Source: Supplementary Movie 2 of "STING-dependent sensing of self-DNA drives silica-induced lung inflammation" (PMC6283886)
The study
The authors expose mice, and mouse and human immune cells in culture, to crystalline silica particles, which cause the lung disease silicosis. They examine how cells respond to the particles and which innate immune signalling pathways are involved.

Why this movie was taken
It follows live wild-type mouse bone marrow-derived macrophages cultured with silica microparticles. A companion movie shows unexposed macrophages as the control. The silica used in the study is DQ12 crystalline silica (median diameter 2.2 µm), given to macrophages at 250 µg/mL in the other culture experiments; the dose for this movie is not stated separately. The view is a single greyscale transmitted-light panel with no fluorescent marker, so nothing is colour-coded. Neither the cells nor the particles are labelled in the frames. The file has 25 frames; no clock is printed and the frame interval is not given. Scale bar 100 µm.

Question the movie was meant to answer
How do macrophages and silica particles behave over time when they are cultured together?

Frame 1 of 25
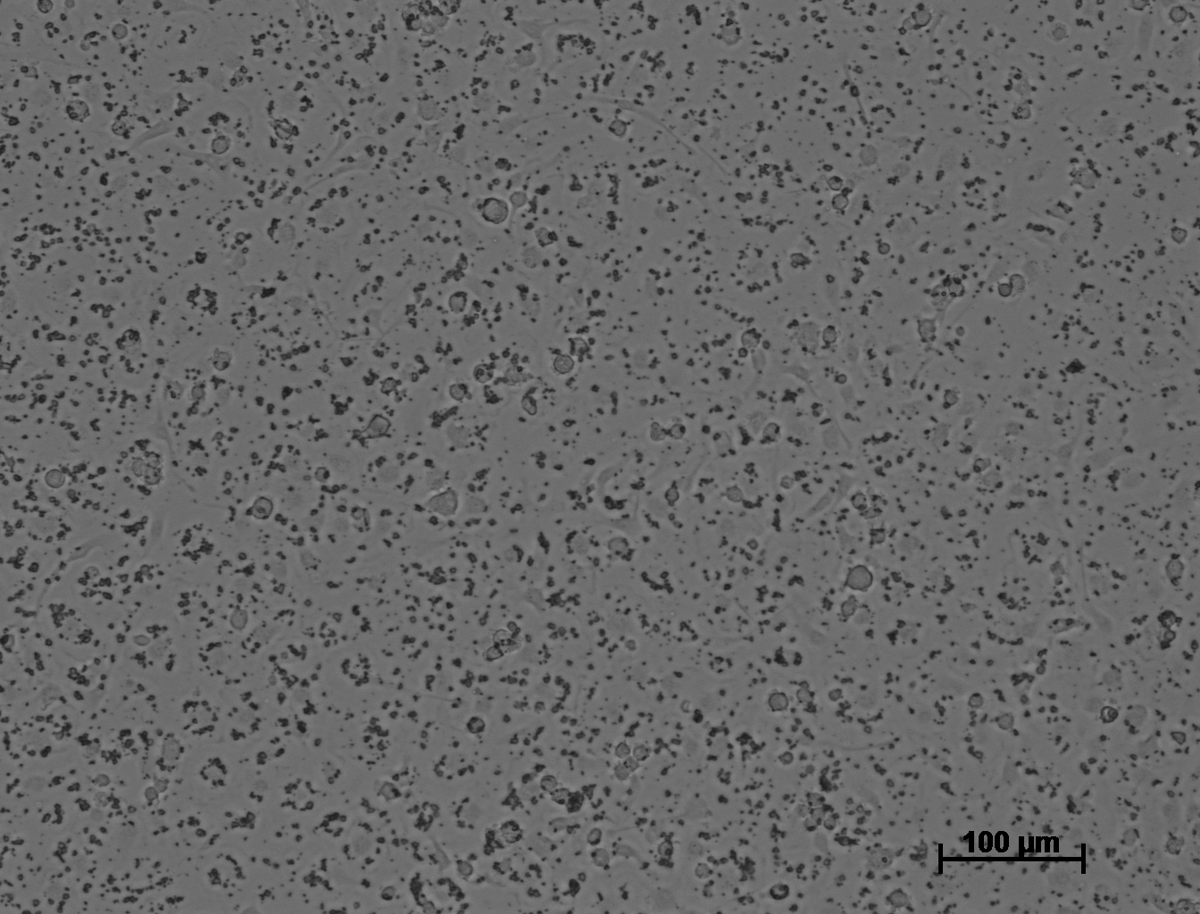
The system is a culture of mouse bone marrow-derived macrophages, professional phagocytes that now share their substrate with crystalline silica. Macrophages normally clear particles by probing with ruffles and protrusions, binding them through surface receptors (for silica, scavenger receptors such as MARCO in other work), and wrapping them in an actin-driven cup that closes into a phagosome and fuses with lysosomes. Quartz cannot be digested, and in other studies its reactive surface damages the phagolysosome membrane, which can trigger inflammasome signalling and cell death. The movie therefore tests whether the cells gather the silica, and what carrying it does to them.

At this point most of the silica still lies free: small dark grains and short aggregates are scattered across almost the whole substrate, including the open ground between cells. The macrophages are a mixed population, some flattened into faint spindles with long, thin processes, others rounded and sharply outlined, either loosely attached, newly settled or already stressed. Contact has begun, because several cells bear grains at their edges and some grains form cell-sized rings or clusters, probably marking the outlines of thin macrophages underneath. Transmitted light cannot separate bound from engulfed grains, so uptake is plausible but unproven here.

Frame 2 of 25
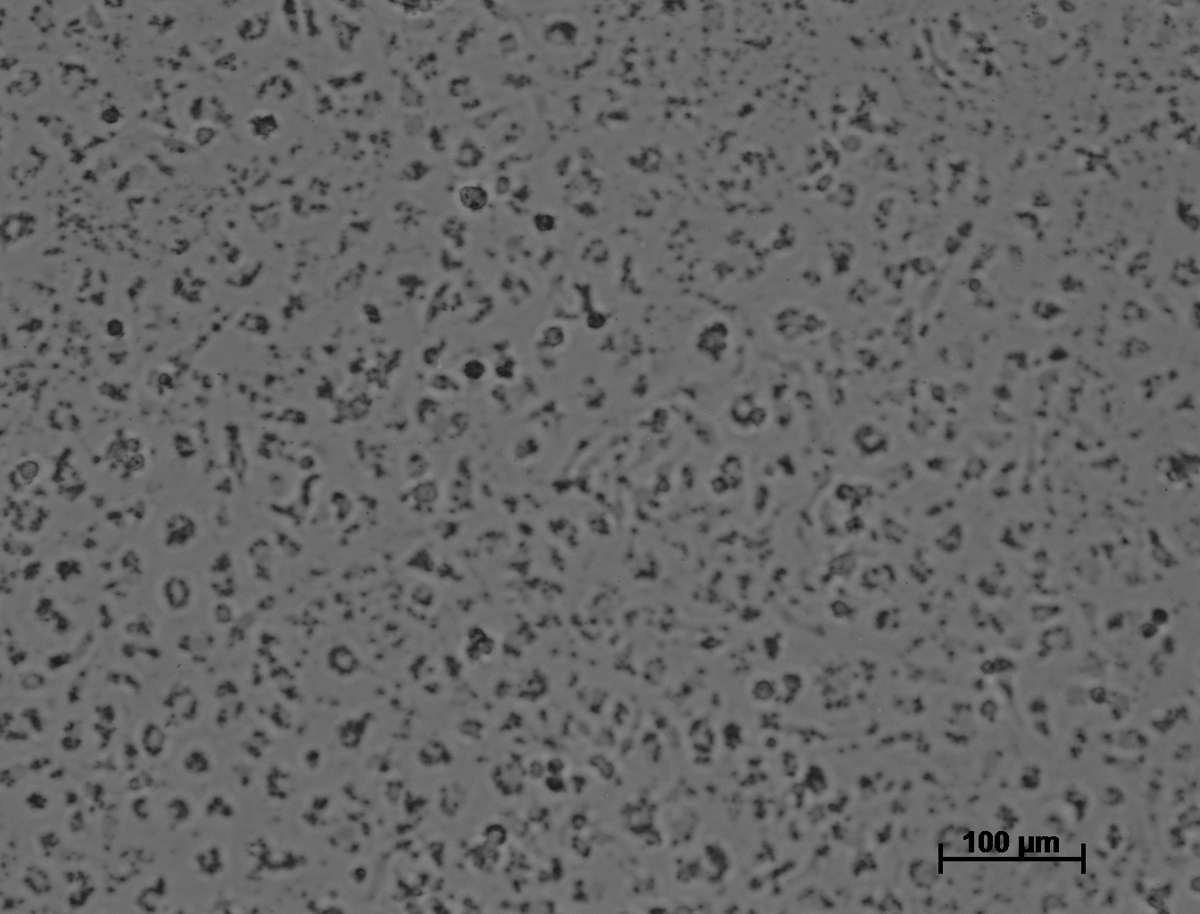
The macrophages are sweeping up the silica and concentrating it on or inside themselves. Grains that were spread over the substrate now sit mostly in cell-sized clusters, crescents and rings separated by cleaner ground, especially in the lower left, and the number of small isolated grain spots falls by about half. The upper part of the field still has loose grains, so clearance is uneven. Focus is softer here, which hides some fine grains, but blur alone would not regroup them.

Many rings have a smooth, grain-free centre of roughly nuclear size. This fits engulfed silica carried inward along microtubules and packed around the nucleus, as phagosomes are in other macrophages, so the rings I first read as cell outlines may instead be perinuclear cargo. Grains stuck to the cell surface remain possible.

Some grain clusters are elongated, probably in cells still spread or crawling. A few compact, very dark round bodies may be heavily loaded or dying cells, but nothing here demonstrates death. The view shifts by about 15 µm between the frames, but several rounded cells can be matched. A large round cell in the upper centre had a clear interior and grains only at its rim; it now shows dark grains inside its outline, which favours uptake.

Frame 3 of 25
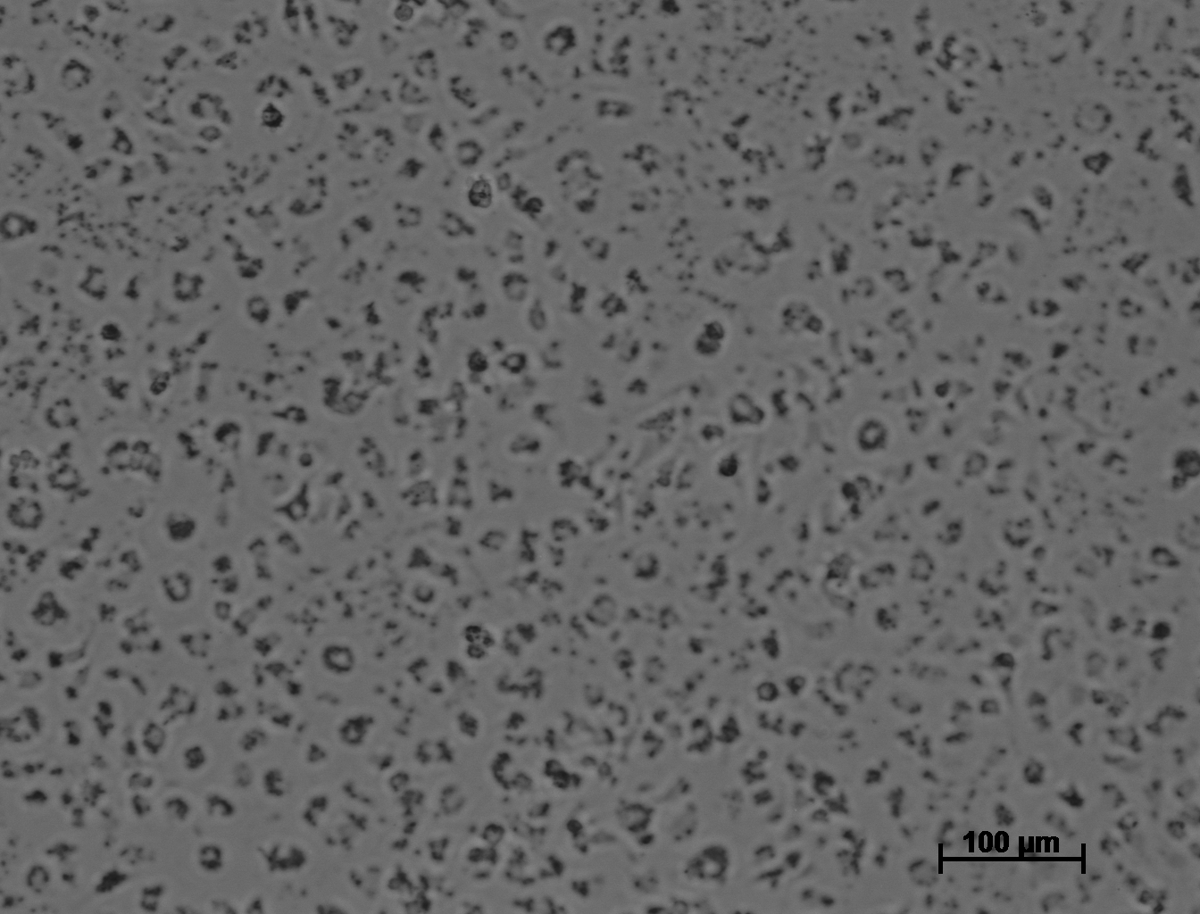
The macrophages keep clearing silica and packing it into tighter loads. Ground between cells is cleaner, and many broken chains of grains have become thicker crescents, caps and closed rings around a smooth, probably nuclear, centre. This strengthens the perinuclear-cargo reading: phagosomes carried inward by dynein would produce this packing, although silica held on the cell surface is still not excluded. Loose grains persist in patches at the upper left and upper right, as expected if each macrophage clears only the ground it can reach.

Several loaded cells can now be matched. Some rings hardly move, while many other clusters change shape or position, so carrying silica has not stopped movement across the population. One compact dark body in a central pair has probably opened into a ring, which suggests a loaded cell rearranging its cargo rather than a corpse. The large round cell in the upper centre stays almost in place; its margin becomes uneven and the grains within its outline take up new positions, as expected for a loosely attached cell whose cortex and cargo are still active. Lysis is not visible.

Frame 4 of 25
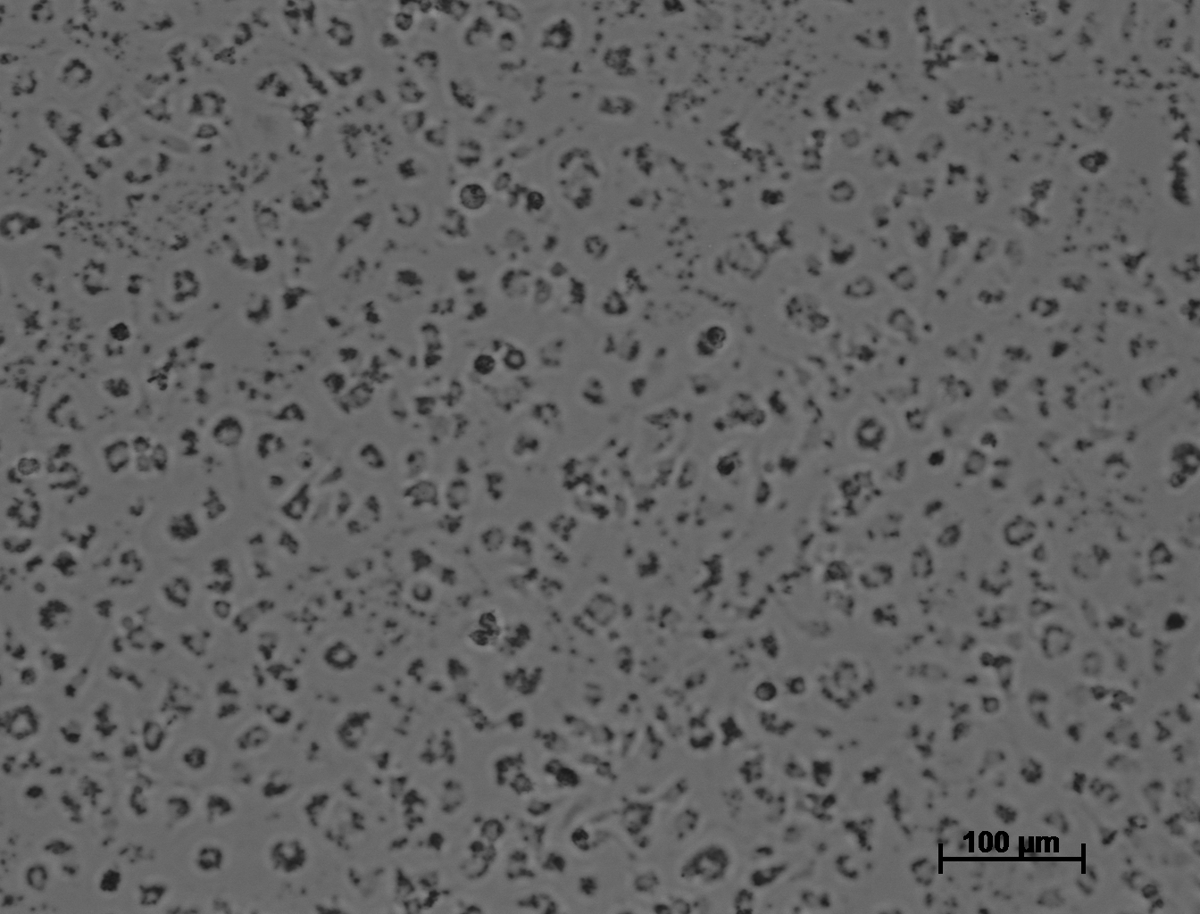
The macrophages continue to gather and rearrange silica, and the rounded cells are taking part. The large round cell in the upper centre has been rounded since the start; its uneven margin is now smooth and the grains inside its outline have moved again. In the lower centre, another cell that was already round at the start now looks darker and sharp-edged, as expected if it is filling with silica. Grains lying within such round outlines favour engulfment over attachment, though sharper focus adds to the contrast. The central pair of loaded cells looks rounder, and no cell visibly bursts. Loss of adhesion is enough to explain these shapes.

Nearby, a multilobed body rearranges its lobes. It was already a group of small rounded cells in the first frame, so shifting of clumped cells explains it better than blebbing.

Elsewhere, a broken crescent near the lower left has closed into a ring, while several other rings barely move, as expected if cargo settles around the nucleus. Loose grains persist in the same upper patches, with smaller patches left of the lower centre and toward the right edge, so clearance there is slow over this interval.

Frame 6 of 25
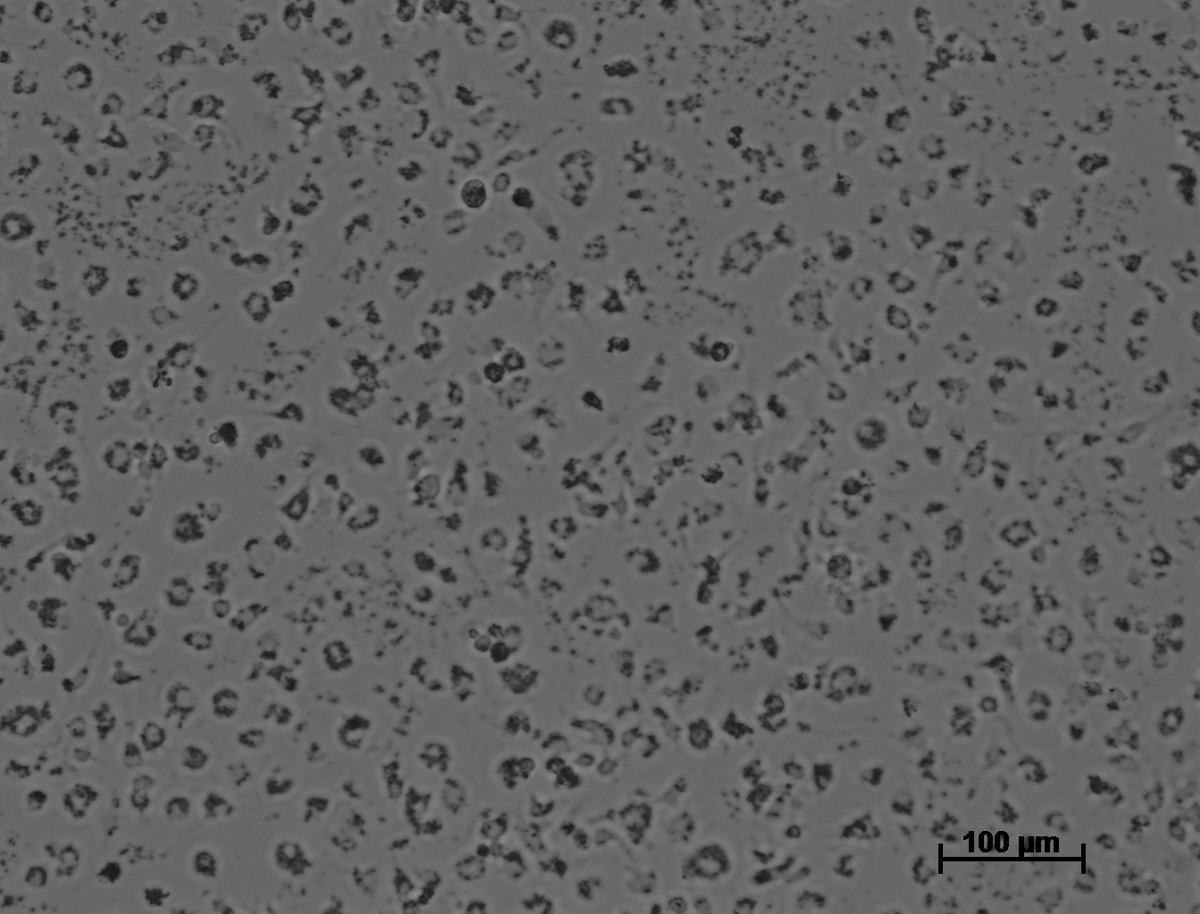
The loaded macrophages are now diverging: most keep moving and repacking silica, while a few collapse. Left of centre, a ring-shaped cell contracts within one frame interval into a compact dark mass with a small bubble at its edge, as expected when the cortex contracts and membrane detaches from it. Near the centre, an elongated loaded cell rounds into a compact dark body and then loosens into a ragged clump; a pale outline beside it fades while its crescent of grains stays put, through lysis of a neighbour or a thin cell shifting over it.

The multilobed body below the centre resolves into separate rounded bodies of different darkness, the larger ones about 12 µm across. That is the size of whole small cells, so it is a clump rather than one blebbing cell.

Rounding by itself does not mark damage. The upper sphere stays round while silica keeps moving inside it, and the lower-central round cell shifts against a neighbouring crescent of grains, which only makes its outline look irregular. Any death here probably follows lysosomal damage, but its pathway cannot be read without markers. The patches of loose grains remain largely uncleared.

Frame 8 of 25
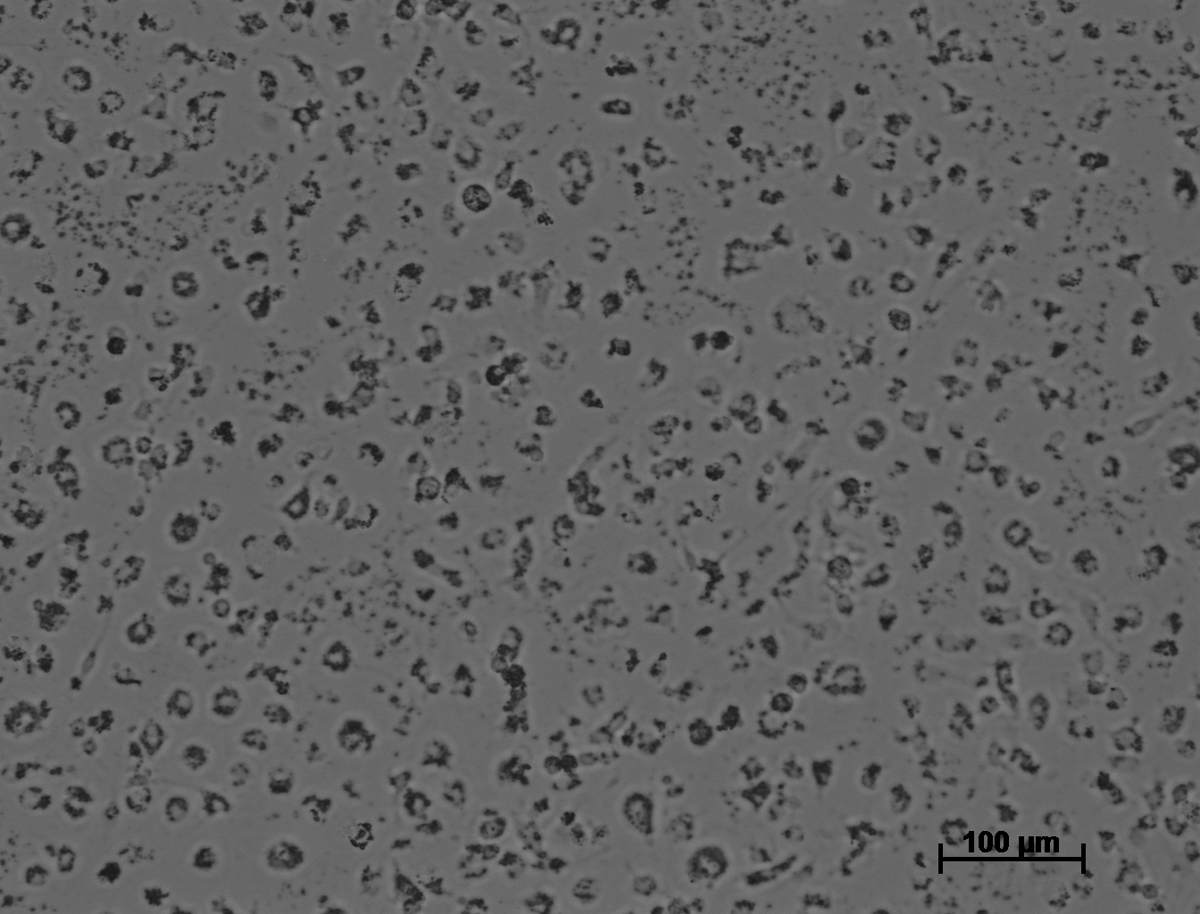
The macrophages carrying silica are still motile, and some press against their neighbours. Below the centre, the rounded cells of the clump shift against each other while a broad, granular macrophage beside them stretches into a column of grains that meets the darkest one. This could be early efferocytosis if that dark cell is dying, and silica released by death would then pass to the next phagocyte, but engulfment is not visible and simple crowding would look similar.

Left of centre, the compact dark mass loses its bubble and then stops changing, with its grains holding the same pattern. Arrest straight after contraction and blebbing favours death over a brief retraction; in other work on mouse bone marrow-derived macrophages, movement stops when the membrane becomes permeable (PMC5682879). Lower down, a newly sharp-edged, knobbly cell appears, probably another cell contracting or detaching. The upper sphere stays round with its silica still shifting inside, as in a living, loosely attached cell.

Near the centre, a loose arc of grains draws together into a dense load with a thin process behind it, as expected for a polarised, crawling cell. The patches of loose silica remain, so the population is mainly reworking cargo rather than clearing new ground.

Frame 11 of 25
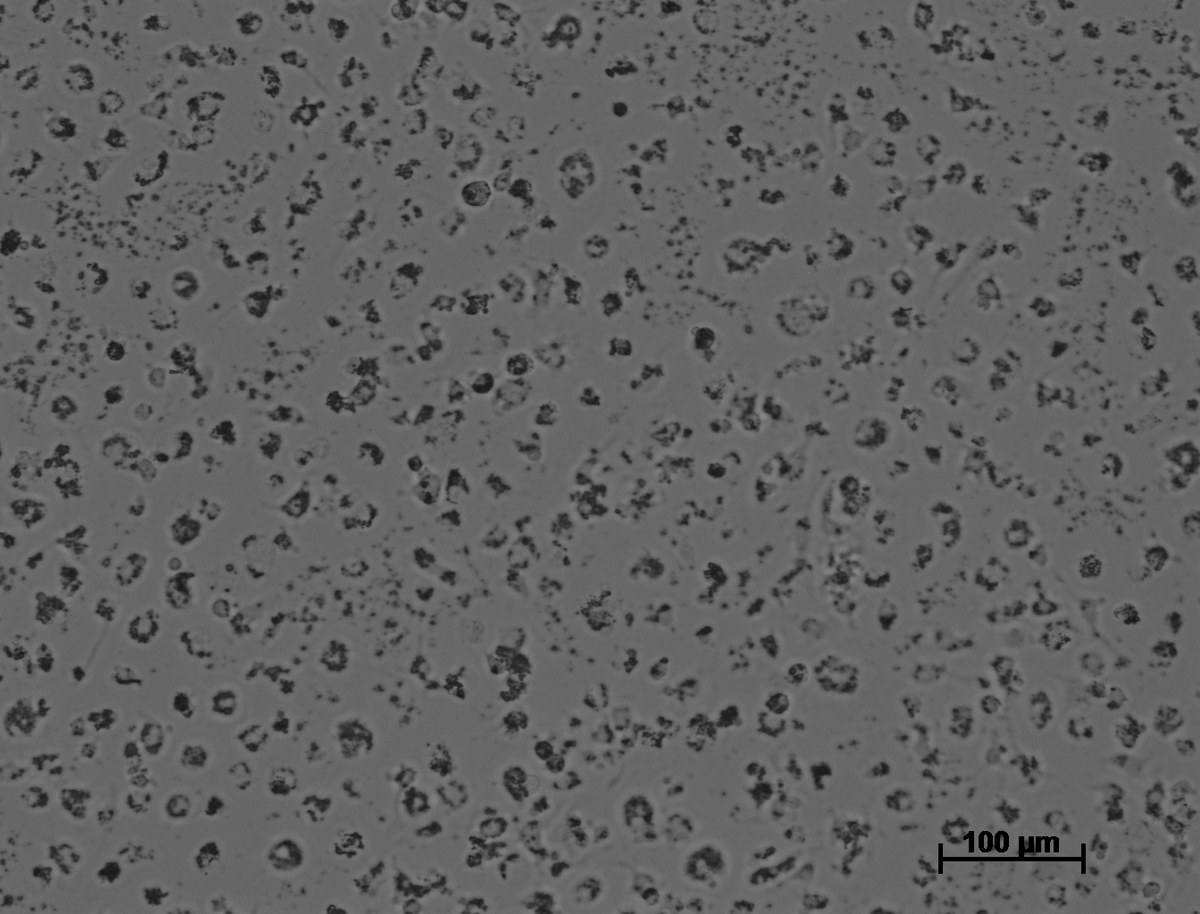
More loaded macrophages are collapsing in a similar way, while most of their neighbours survive. Near the top centre, an elongated ring-shaped cell contracts within one frame interval into a dark sphere about 10 µm across, puts out a bubble that seems to separate, and then barely changes. In the lower left, one of two adjacent ring-shaped cells contracts into a small dark body and a faint pale disc appears beside it, as the other keeps its ring. Sudden contraction, membrane bulging and then stillness fit death, probably from phagolysosomal damage, though no marker confirms this.

Beside the clump below the centre, a sparsely loaded oval cell swells into a larger pale disc and then shrinks to a faint granular ghost that persists, suggesting swelling and lysis. Right of centre, a sharply outlined round cell becomes an irregular, lobed cluster that keeps changing shape, so re-spreading or joining neighbours is likelier than rupture.

The clump and grain column condense, so efferocytosis remains unproven. The ragged body near the centre compacts again beside its unchanged crescent. About two thirds of the loads now hold their place and pattern between frames, up from about a third by frame 4. Loose silica persists in its patches.

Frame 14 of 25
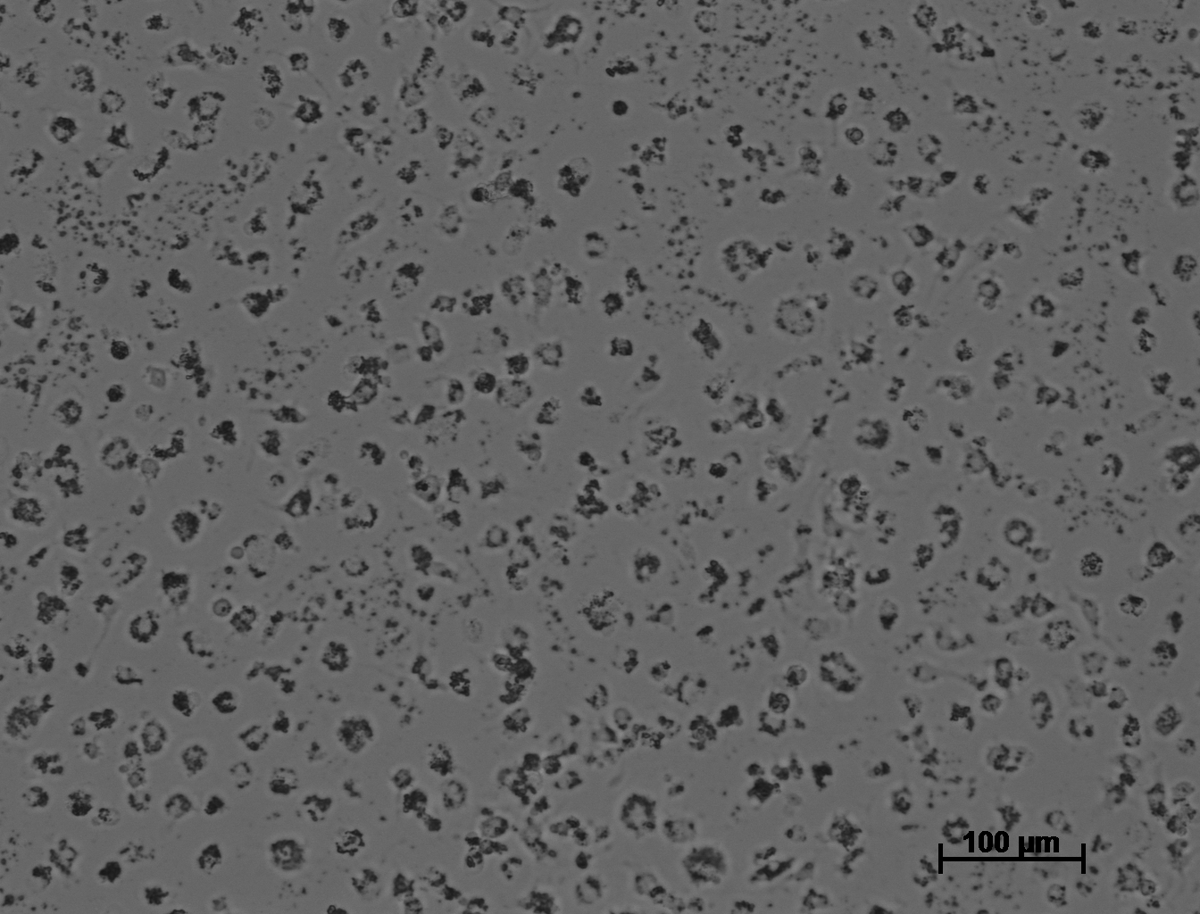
Collapsing macrophages now show a second step. In the upper centre, a large ring-shaped cell shrinks within one frame interval into a dense body; in the next, a smooth, pale balloon bulges from it, and then grains and balloon stop changing. Contraction, swelling and stillness in that order fit fluid entering beneath a detached membrane. In other work on these macrophages, movement ceases and swelling begins once gasdermin pores open (PMC5682879), but no marker shows the pathway here. In the lower left, the ring that had outlasted its neighbour contracts into a dark, notched mass and then stays fixed, while the neighbour keeps its pale disc. The smooth sphere near the top also hardly changes.

Other rounded cells are plainly active. The upper round cell stretches into an elongated body with its silica packed at one pole, probably starting to crawl. Right of centre, a dark sphere and the small load attached to it become an elongated, irregular mass that still bears a bubble; re-spreading or collapse could explain that.

Left of centre, one living cell gathers its silica into a cap at one pole. Nearby, a small grain-poor body moves up to a pale oval cell; uptake is not visible. Loose silica remains uncleared in its patches.

